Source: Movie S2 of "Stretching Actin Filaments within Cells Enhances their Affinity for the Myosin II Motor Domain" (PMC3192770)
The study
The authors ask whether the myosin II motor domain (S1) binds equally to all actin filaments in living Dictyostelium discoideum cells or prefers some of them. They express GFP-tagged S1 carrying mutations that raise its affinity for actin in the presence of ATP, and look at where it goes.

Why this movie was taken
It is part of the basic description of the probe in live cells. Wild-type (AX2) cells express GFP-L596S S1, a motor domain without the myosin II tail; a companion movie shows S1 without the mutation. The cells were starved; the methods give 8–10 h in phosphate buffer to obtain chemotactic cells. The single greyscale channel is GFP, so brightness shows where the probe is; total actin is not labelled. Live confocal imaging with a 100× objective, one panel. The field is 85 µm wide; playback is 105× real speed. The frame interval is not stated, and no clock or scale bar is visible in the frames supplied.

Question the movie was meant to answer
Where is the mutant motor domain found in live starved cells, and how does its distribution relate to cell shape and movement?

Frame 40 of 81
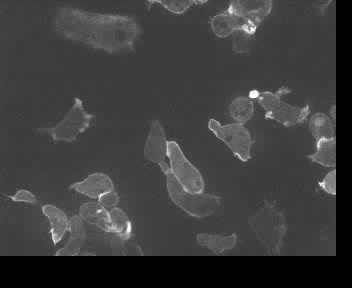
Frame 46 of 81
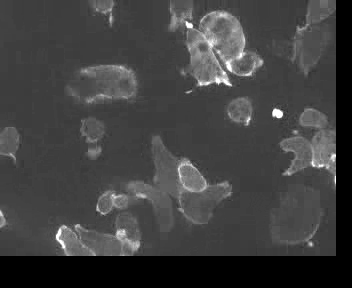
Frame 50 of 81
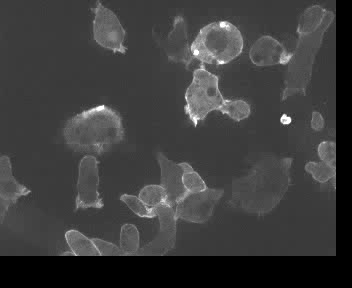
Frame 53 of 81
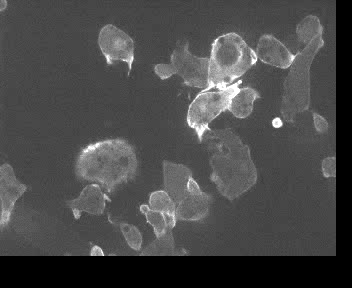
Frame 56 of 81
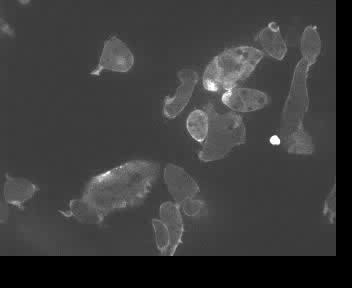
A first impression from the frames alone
A broad cell glides sideways at near-constant speed, like a fan-shaped cell. Seen: the cell is roughly 20-25 µm wide and travels across its long axis, not along it. By eye its centre advances about 2 µm per frame from 37 to 60, on a fairly straight path. The pace is similar while it is hazy and block-like (37-46) and after it sharpens and grows a bristly trailing arc (49 on). Most other cells repolarise within a few frames. Established: Dictyostelium has a fan-shaped, keratocyte-like mode with stable polarity. Inference: this may be such a cell, or an unusually large, possibly multinucleate one, and the stable mode may be why its rear probe arc persists. Passive drift is argued against by the small round cell that stays almost fixed during 42-67. The concave leading margin at 59 is unlike a classic fan.

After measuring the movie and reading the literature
Broad amoeba moves sideways, a known crawling mode
One broad slime-mould amoeba (1 cell in one movie) really does cross the field broadside, on a nearly straight line at fairly steady speed, but this resembles the fan-shaped crawling already known in this species, and the source paper shows a fixed cell of that kind with the same probe at its rear.

What could not be tested comes first: there is no actin marker, nuclear stain or adhesion image, and there is one cell, so the cause of its movement is untested.

A starved Dictyostelium cell normally crawls along its long axis. The first reader noticed one broad cell in Movie S2 that seemed to travel sideways. Measurement confirms it for this 1 cell. From frame 39 to 60 its centre moves 51 µm net along a 54 µm path, 2.57 µm per frame with a coefficient of variation of 0.21, at a median 77 degrees to its long axis. It is one cell throughout, and drift is excluded.

How unusual is it? In 8-frame windows it is straight, and broadside in 14 of 16. None of 41 other tracks in this movie, and none of 22 in the non-mutant control S1, is straight, fast and broadside together. But 13 of the 41 are straight at least once, so persistence alone is ordinary. The other tracks were segmented automatically, so the counts are approximate.

Two measurements go against the first reading. The shape is not stable: aspect ratio runs from 2.8 at frame 43 to 1.2 at 51 and back to about 2.1. And the rear probe arc is not new at 49: the rear rim is 1.5-2 times the front at 39-42, nearly equal around 43-46, then 2.3-3 times at 49-52. Speed hardly changes when the bias drops, so the idea that a stable mode keeps the arc is not supported.

The best reading, about 60%, is a large cell in a transient and imperfect fan-shaped mode. The source paper contains this biology: Fig 1B is a fixed starved wild-type cell "moving in a keratocyte-manner" with the same probe along its rear. Later work shows a rear band of myosin II in fans and switching between modes in a mutant line. Our cell is about half the area of published type 1 fans and less constant in shape.

An ordinary broad cell following a common cue remains possible: 70% of 161 other-cell steps in this period are also downward. The cell is about 2.6 times the median isolated blob, so it may be binucleate, which nothing here tests.

So the observation is sound for one cell, the fan-like label is plausible, and the phenomenon is known. Whether direction persists when shape and rear probe do not would need many cells.

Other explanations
1. Ordinary amoeboid cell, broad by chance and following a shared cue (about 24%). For: 70% of 161 other-cell steps in 39-61 go downward, mean 0.60 µm/frame down; 13 of 41 other tracks have a stretch as straight as 0.9. Against: 0 of 41 do so broadside. A cue may also act together with the fan mode.
2. Large or binucleate cell, size alone explaining breadth (about 13% as sole cause; compatible with the best explanation). For: about 2.6 times this movie's blob median; 0.5% of normally cultured cells exceed 200 µm2. Against: outline includes halo; nuclei unstained, so untested.
3. Two side-by-side cells, or different cells in the two phases (about 2%). Against: checks.
4. Drift or flow (about 1%). Against: checks.

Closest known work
Nearest: PMC3192770 (source, opened): same probe, strain and starvation; fixed keratocyte-like cell with rear probe. Left as new: only a live track of one such-looking cell.
PMC8666840 (opened): fan-shaped Dictyostelium, wild-type AX2 included; GFP-myosin II band at the rear. Type 1 fans 326 µm2, 10.8 µm/min. Differs: basal area about twice ours, near-constant shape.
PMC9563996 (opened): repeated spontaneous switching between amoeboid and fan modes in an NF1-deficient line; low-density development may raise fan frequency in axenic wild type. Differs: mutant, Lifeact.
PMC8727941 (opened): gmfA-null fans move along their short axis with high persistence; no keratocyte-like wild-type cells among those scored, so wild-type fans can be rare.
PMC12824319 (opened): giant multinucleate cells keep polarity and motility; normal median area 86.5 µm2.
PMC2645504 (search result only, not opened): model of amoeboid and keratocyte-like modes.

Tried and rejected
One-threshold automatic tracking merged the cell with its neighbour from frame 48; replaced by boxed outlines. The higher threshold fails at 37-39 and 47 but agrees from 48. Watershed tracks merge and split in clusters, so comparator counts are approximate; an automatic track of the target itself (40-54) was left out of the 41. "Only cell that moves straight" rejected: 13 of 41 others do for 8 frames. "Rear arc begins at 49" rejected. Absolute speed not derived. An attempt to view Movie S5 frames failed.

